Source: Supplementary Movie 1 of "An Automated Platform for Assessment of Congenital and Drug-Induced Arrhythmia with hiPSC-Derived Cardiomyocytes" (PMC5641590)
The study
The authors use a fluorescent voltage-sensing dye, an automated high-speed microscope and automated image analysis to record action potentials from human induced pluripotent stem cell-derived cardiomyocytes (hiPSC-CMs) in 384-well plates, with and without drugs.

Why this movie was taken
It illustrates the culture, dye-loading and imaging conditions. The cells are commercial iCell hiPSC-CMs from a healthy individual; no drug is mentioned. Single panel. Green is VF2.1.Cl (VoltageFluor), which inserts in the plasma membrane and whose fluorescence changes with transmembrane potential. Blue is presumably Hoechst (nuclei); the methods say one Hoechst image was taken after the time series, so blue is probably a still overlay. Recorded at 100 Hz with a 20x objective on the IC200 KIC and said to play in real time. The methods give 6.5 s for 100 Hz recordings, but the file has 453 frames, so the exact time per frame is unsure. No clock or scale bar.

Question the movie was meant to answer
How do the dye signal and the cells behave over time in an untreated culture, and how does this compare across the field?

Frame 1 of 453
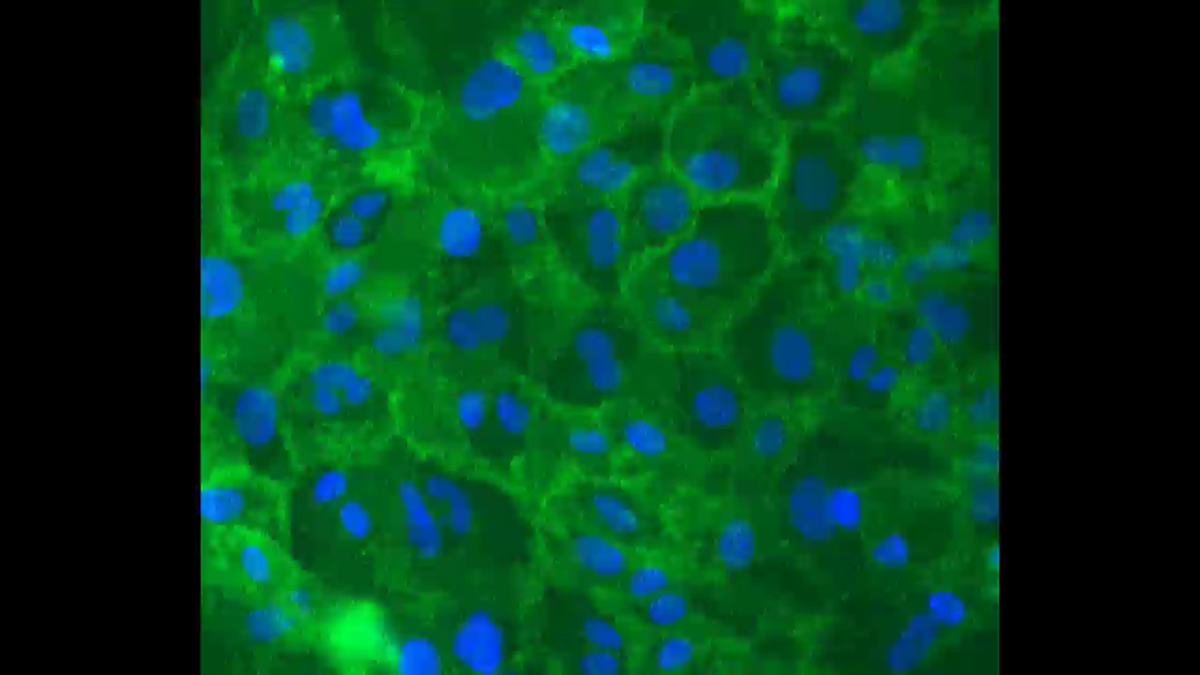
These iPSC-derived cardiomyocytes form a confluent, electrically excitable sheet, with VF2.1.Cl outlining several cells where their membranes meet, while elsewhere the membrane above and below each cell blurs into a diffuse haze. Closely paired nuclei in several cells suggest binucleation, common in cardiomyocytes, though overlapping neighbours could look the same. Nuclear size varies widely and some nuclei are lobed, so the culture is not uniform.

In cultures like this, pacemaker-like currents and weak resting K+ current let cells fire spontaneously. Na+ channels drive the upstroke, L-type Ca2+ channels sustain the plateau and trigger Ca2+ release and contraction, and K+ channels repolarize the membrane. Gap junctions pass current between neighbours, so a sheet usually fires nearly together. VF2.1.Cl brightens on depolarization, so each action potential should appear as a brief rise in membrane fluorescence; the movie tests whether that happens, and how evenly, without drug.

A single frame cannot say whether the cells are resting or depolarized. Differences between cells now, such as the dim multinucleated area and the very bright patch near the lower edge, probably reflect dye uptake, membrane amount or rounded, possibly dying cells, rather than voltage. The Hoechst nuclei, probably a still overlay, cannot report movement.

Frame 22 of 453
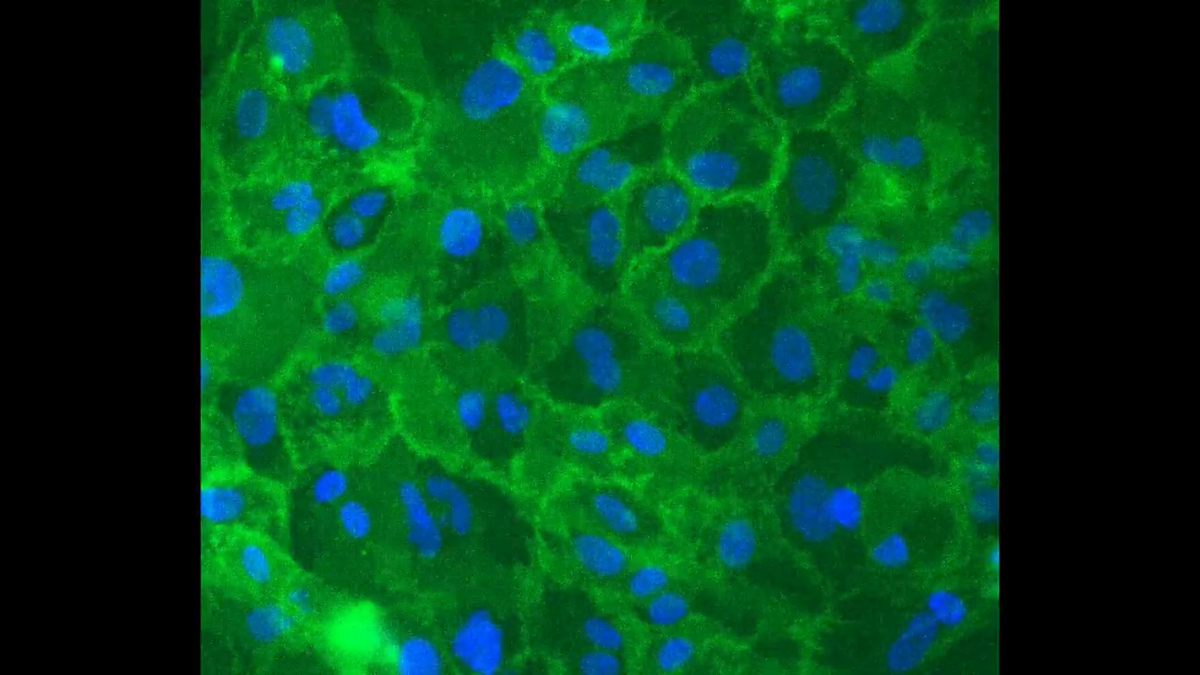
The sheet shows no clear action potential or contraction in this interval. VF2.1.Cl looks slightly stronger over much of the sheet by the end, but this arrives along with finer detail and grain as the video encoding sharpens, so I would not call it depolarization. Cell borders hold their positions, with no sign of the shortening that Ca2+ release would drive. The span is only about 0.2 to 0.3 s, and cultures like this usually beat about every one to two seconds, so the cells may simply be between beats, with pacemaker-like currents slowly depolarizing them. That part is a guess.

The large multinucleated area stays dim and the bright patch stays bright, as expected if dye uptake or membrane amount sets those differences. One correction: some of the haze I attributed to membrane above and below the cells was encoding blur, since many more irregular, closely apposed borders are now resolved. Such contacts could carry gap junctions, though the dye cannot show them.

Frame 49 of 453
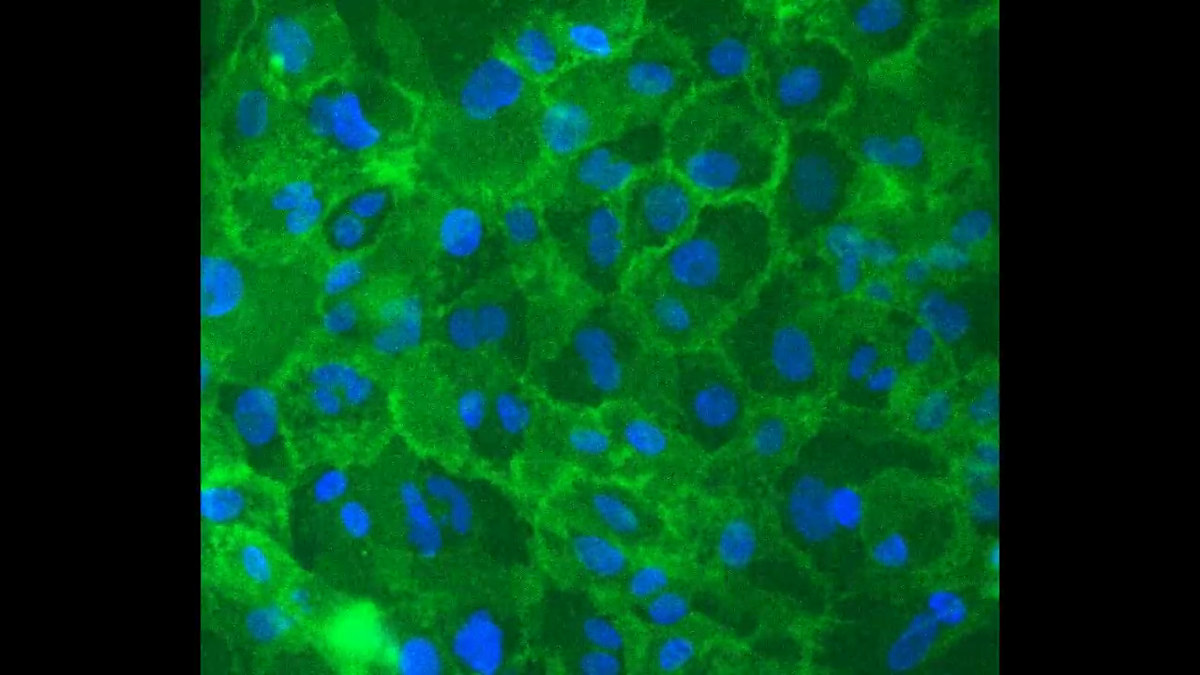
The sheet shows no action potential or contraction yet, but it is slowly depolarizing. Averaged over the field, VF2.1.Cl creeps up by about 2.5%, slowly at first and faster over the last ten frames or so, while cell borders and the small paired-nucleus cell keep their shapes and positions. The rise is too gentle to see in any one cell, and the sharpening of the picture had largely settled before it.

This answers what frame 1 left open: the cells are in diastole, not on a plateau, since a plateau should fade rather than climb over these 0.27 to 0.4 s. An accelerating upward drift is what pacemaker-like inward currents would produce when little IK1 holds the membrane; in other hiPSC-CMs IK1 is almost negligible and spontaneous diastolic depolarization is common (PMC4315032). Which inward current carries it, such as the HCN current or Na+/Ca2+ exchange, the dye cannot say. If the drift is pacemaking, it should end in a regenerative upstroke once Na+ and L-type Ca2+ channels reach threshold.

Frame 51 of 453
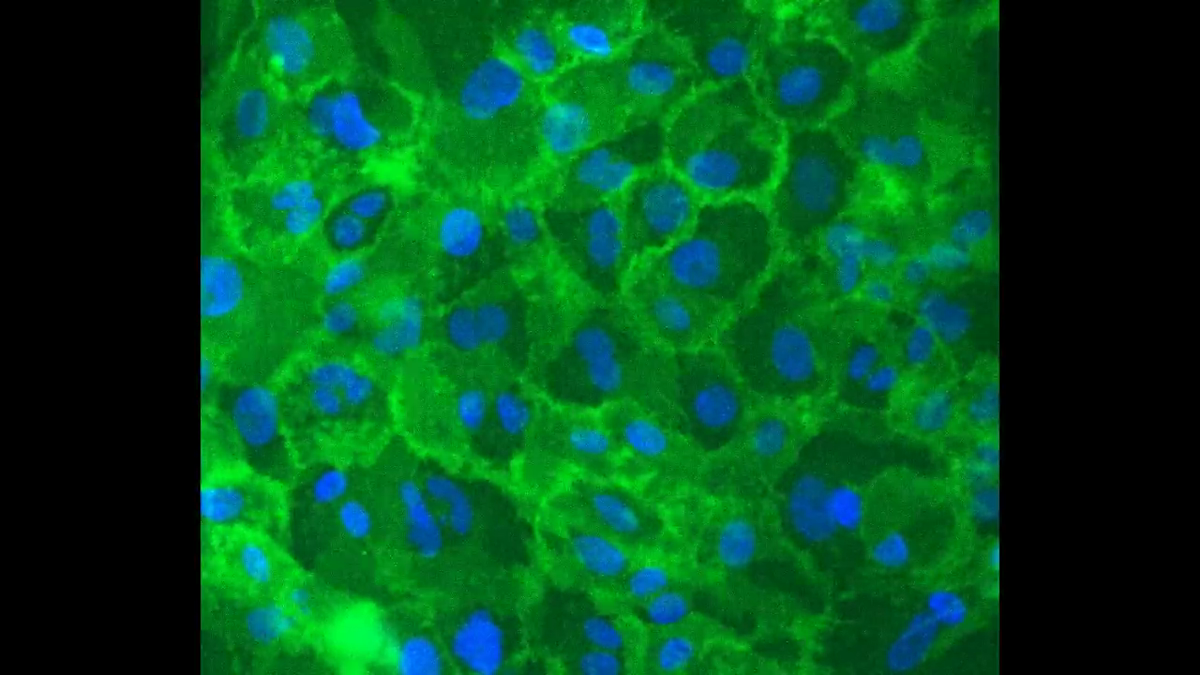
The sheet now fires its first action potential of the movie. VF2.1.Cl begins to rise faster one frame after the slow diastolic creep, then takes its steepest step in the next frame, over most of the sheet. About three quarters of the climb is done within these two frames, roughly 20 to 30 ms. That speed fits a regenerative upstroke, probably Na+ channels joined by L-type Ca2+ channels once pacemaker-like depolarization reached threshold. It also supports reading the earlier creep as diastolic depolarization.

No wavefront can be followed by eye, but the cells on the side of the field opposite the bright patch lead the rest by roughly a third to half a frame, a few milliseconds. Such a short lag would fit fast gap-junction conduction from outside or near that side, though it is below the frame time and so only tentative. The small paired-nucleus cell and other dimly stained cells brighten less than their neighbours, perhaps because they hold little dye or are poorly excited.

Borders have not moved, as expected, since Ca2+ release and shortening follow the upstroke. Sustained brightness followed by decay would confirm an action potential.

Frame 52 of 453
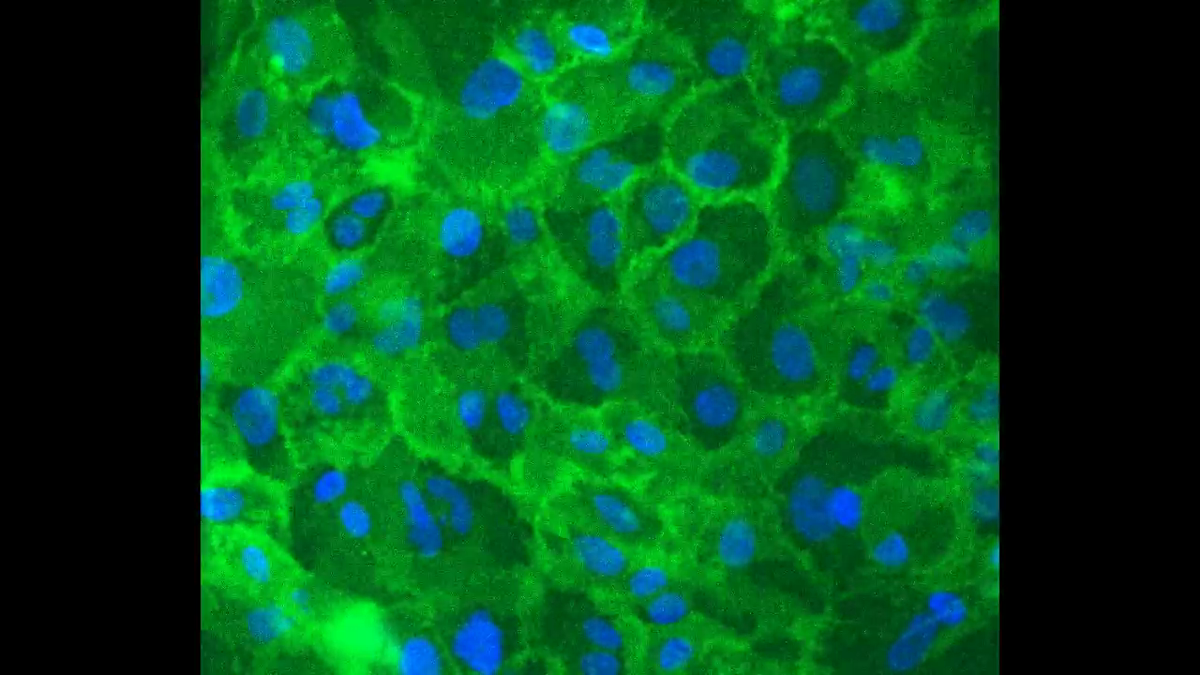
The sheet is still depolarizing: VF2.1.Cl climbs by about another fifth of the upstroke over most cells, both across the broad membrane haze and along many borders. The upstroke therefore spans about three frames, roughly 30 to 40 ms, and is now about 95% complete. The brightness is building rather than falling back, which favours an action potential over one-frame flicker.

An abrupt upstroke caught partway through one exposure would fill only two frames, so a slower rise is likely, although lags of a few milliseconds between regions stretch the average a little. In other hiPSC-CMs, scarce IK1 leaves the membrane depolarized in diastole, which inactivates some Na+ channels and slows the upstroke (PMC4315032), so L-type Ca2+ current probably contributes more. The dye cannot separate the two currents.

Borders and nearby cells hold their positions, so no shortening is detectable yet.

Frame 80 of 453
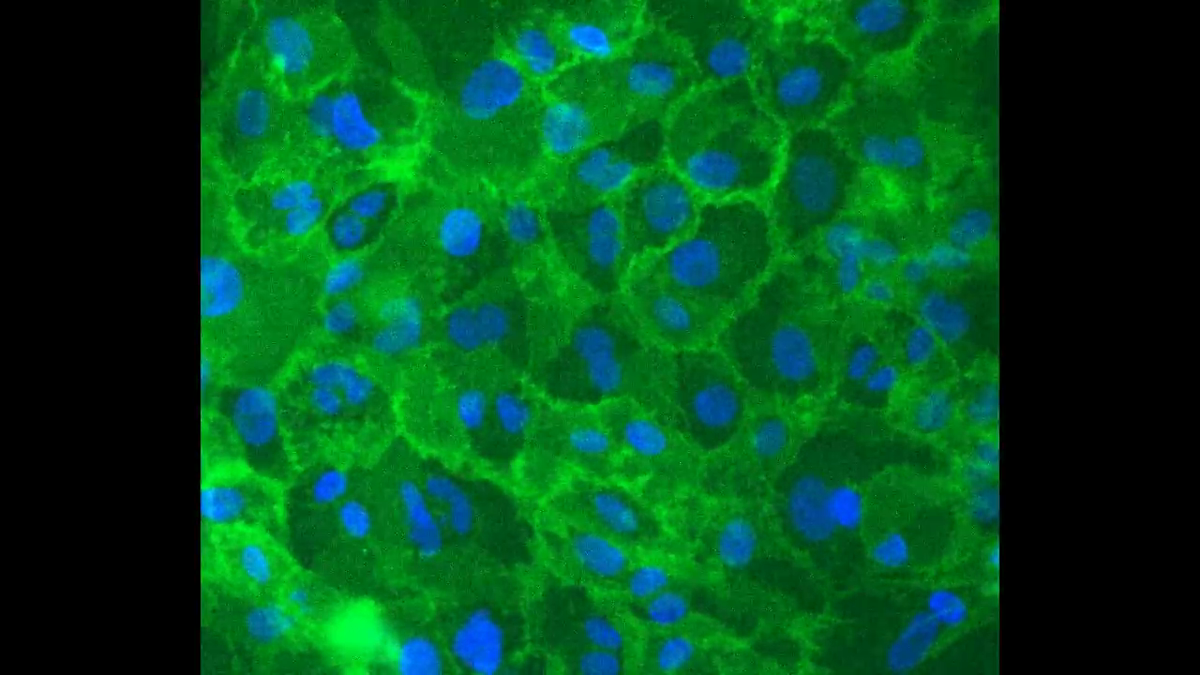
The sheet has passed its peak, is repolarizing, and contracts. VF2.1.Cl tops out a few frames after the upstroke, loses less than a tenth of its rise over the next 10 frames or so, then fades steadily; about two thirds of the rise remains by the end, 0.28 to 0.4 s after the previous frame. A rise over about three frames followed by a much slower fall is the shape of a cardiac action potential, here with a sloping shoulder rather than a flat plateau.

During the shoulder, inward L-type Ca2+ current probably nearly balances outward K+ current. As Ca2+ channels inactivate and delayed rectifiers such as hERG (IKr) open, K+ efflux wins. The fall is broadly shared, as expected if gap junctions even out repolarization. Most of the large multinucleated area follows it; only its darkest part, like other dim cells, shows a small change.

Cell borders start to shift about 10 frames after the upstroke and are most displaced at about 28 frames, around the end of this interval. The small paired-nucleus cell, for example, is carried sideways by about 4% of its length. Borders in different parts of the sheet move in different directions, so the cells are pulling on one another rather than the whole view drifting. The lag behind the voltage fits Ca2+-triggered shortening. The still nuclei do not take part.

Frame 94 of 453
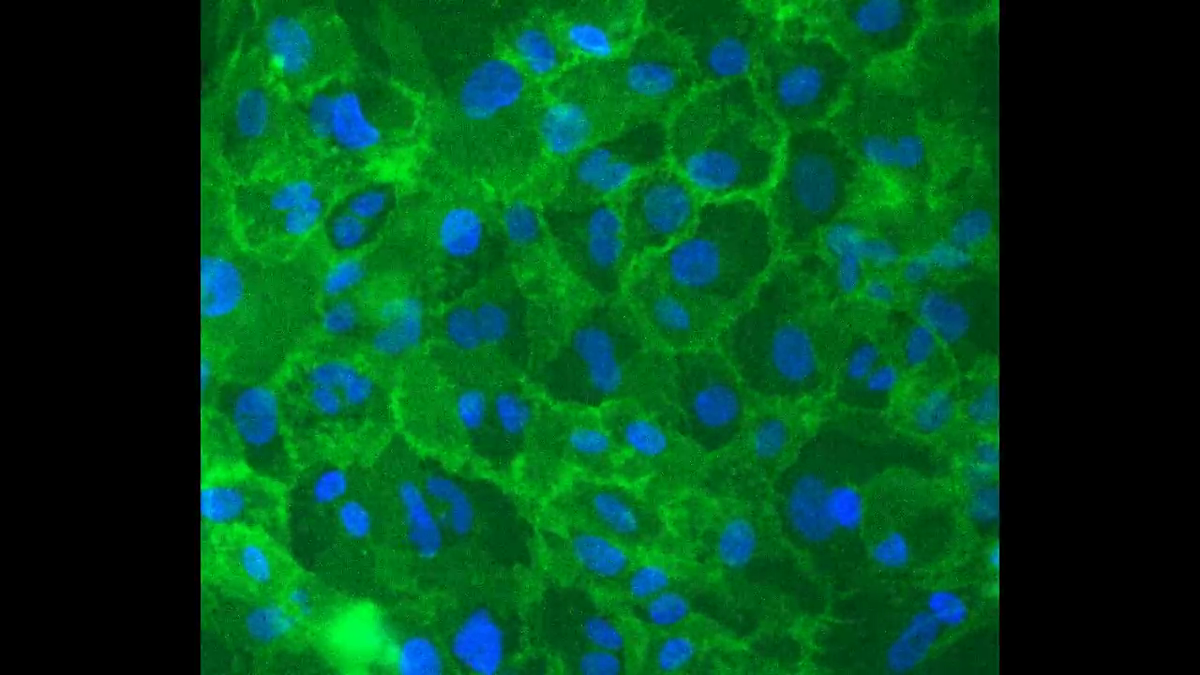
The sheet is still repolarizing and has begun to relax: at frame 80 the membrane had not yet returned to rest. VF2.1.Cl fades further over most cells during these 0.14 to 0.2 s, until about 30% of its rise remains. The fall is gradual and shared, with no region visibly lagging. That is what coupled cells would show, since current through gap junctions pulls late repolarizers toward their neighbours.

Counted from the upstroke, depolarization and recovery have now taken about 0.4 to 0.6 s, a plausible duration for undrugged hiPSC-CMs. Ca2+ channels have probably largely closed, leaving IKr, with some help from IK1, to finish repolarization. A true resting level would show as a steady baseline, which is not yet established.

The shifted borders and the small paired-nucleus cell move back by more than half toward their starting positions. Relaxation thus overlaps the later part of repolarization, probably as SERCA and Na+/Ca2+ exchange clear Ca2+. The very bright patch barely changes because it is close to the brightest level the recording can show, so its voltage cannot be read.

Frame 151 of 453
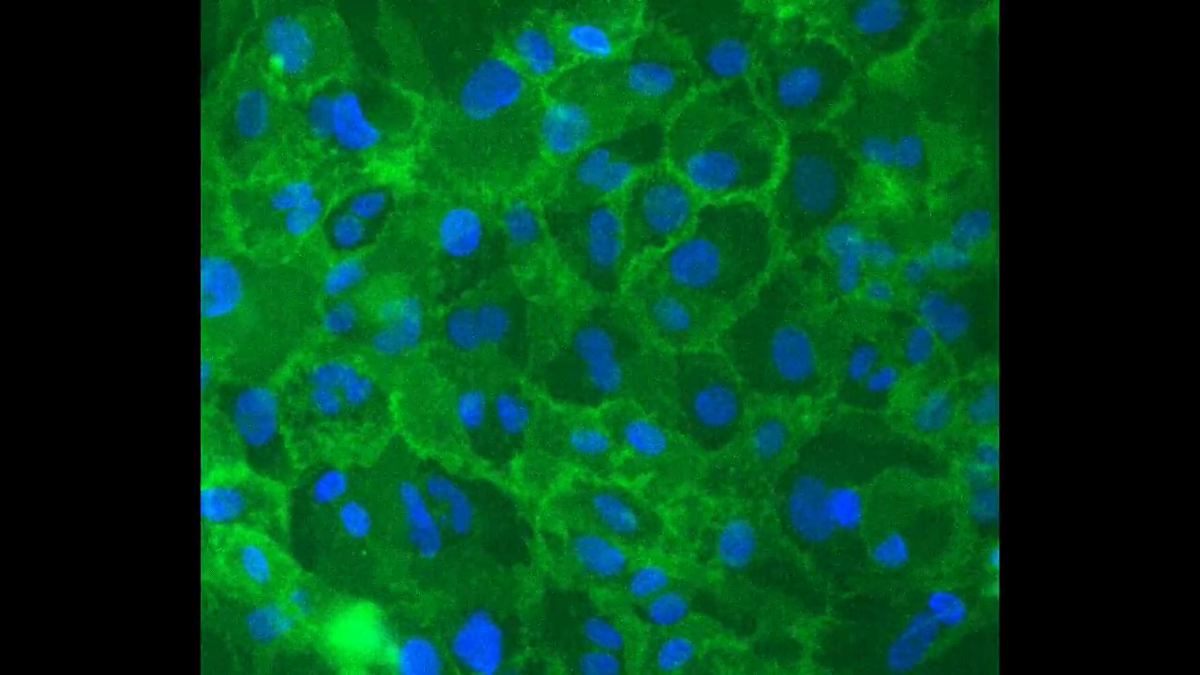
The sheet finishes repolarizing and relaxing, and settles into diastole. VF2.1.Cl dims further over the broad membrane during roughly the first 15 to 20 frames, then stays nearly level for the rest of this 0.57 to 0.8 s interval. That supplies the baseline missing at frame 94. Flattening also argues against photobleaching as the main cause of the earlier fade, since bleaching should continue under steady illumination.

Cell borders complete their return about 56 frames after the upstroke, close to when the voltage signal levels off, and then hold still. Contraction and relaxation have therefore run one full cycle with the action potential, as excitation-contraction coupling predicts.

IKr has probably done most of its work and is deactivating. The weak IK1 typical of hiPSC-CMs then holds the membrane only loosely, so pacemaker-like inward currents can start depolarizing it again, while Na+ and Ca2+ channels recover from inactivation. A very slight upward creep, about 3% of the action potential's amplitude, appears late in the interval and may be the start of this.

No cell shows a separate brightening, so I see no sign of an early extra beat. About 1.0 to 1.4 s after the upstroke, the sheet has not fired again.

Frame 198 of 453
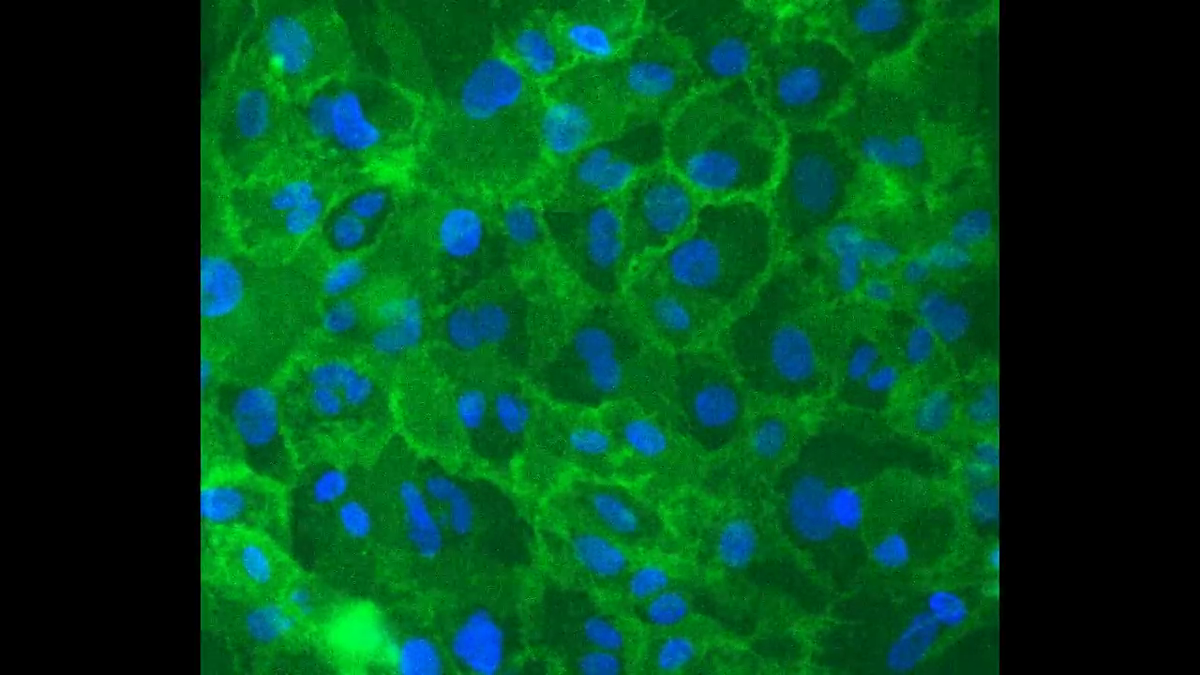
The sheet spends another 0.47 to 0.67 s in diastole and depolarizes slowly throughout. The field-average VF2.1.Cl climbs by about 3.4%, roughly a fifth of the action potential's amplitude, gently at first and faster toward the end. Nearly every region takes part. This is the shape of diastolic depolarization, and the same creep preceded the first upstroke. Bleaching or camera flicker would not produce an accelerating rise, so the cells are most likely approaching threshold.

Spontaneous diastolic depolarization is known in hiPSC-CMs with little IK1 (PMC4315032), and most single iCell cardiomyocytes beat when isolated (PMC8699770). The sheet therefore probably contains many potential pacemakers that drift together through gap junctions, although coupled quiescent cells could be carried along. HCN current, Na+/Ca2+ exchange or other inward currents could drive the drift; the dye reports only their net effect.

No region fires early, and borders keep their positions. The cycle is now longer than about 1.5 to 2.1 s, or fewer than about 30 to 40 beats per minute, depending on the true frame time.

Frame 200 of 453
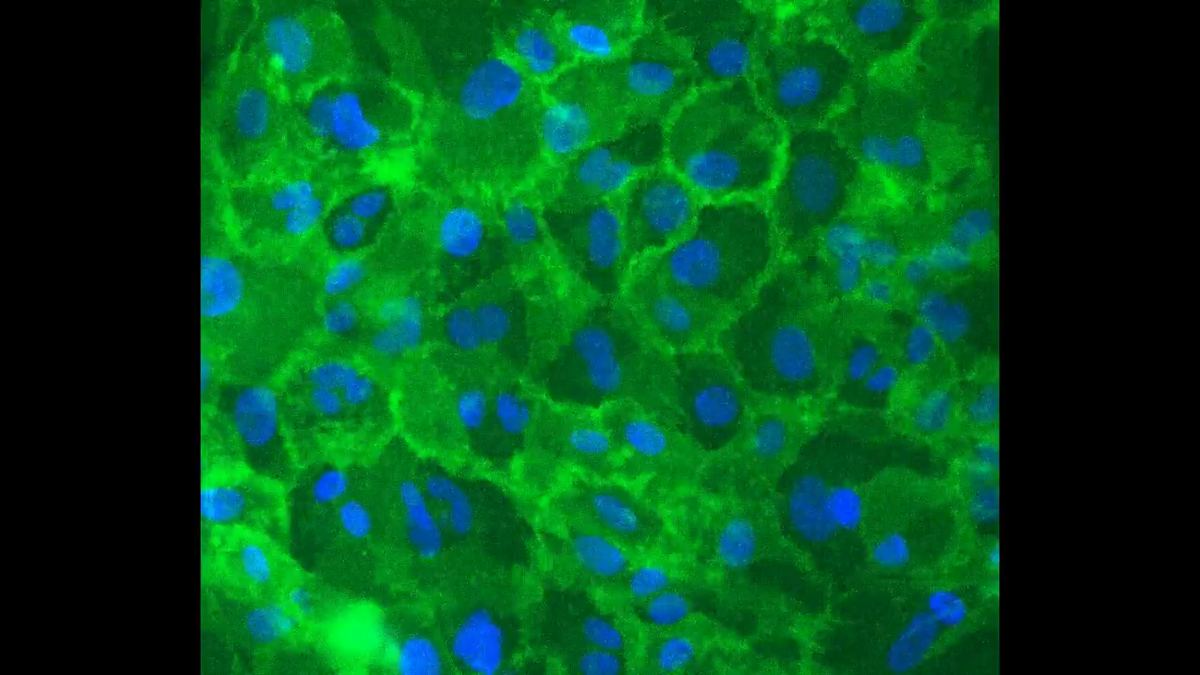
The sheet fires again, ending diastole with a second shared upstroke. VF2.1.Cl covers a bit over a quarter of the climb in the first frame and reaches nearly three quarters in the next, across most cells and their borders. This speed fits regenerative Na+ current, probably with L-type Ca2+ current, once the slow diastolic depolarization carried some part of the sheet to threshold. As in the first beat, the side of the field opposite the bright patch leads by roughly a third to half a frame. The same side leading twice suggests a stable direction of spread, but the lag is shorter than one frame and the pacemaking site itself is not seen.

Measured from the first upstroke, the cycle is about 149 frames, or 1.5 to 2.1 s: roughly 28 to 40 beats per minute. One interval cannot show whether the rhythm is regular.

The small paired-nucleus cell and the darkest part of the large multinucleated area again rise less than their neighbours but at the same moment, so the small response repeats between beats. That suggests a lasting property, such as low dye content or poor excitability, and some of the rise may be haze from neighbours. Borders have not visibly shortened, as expected this early.

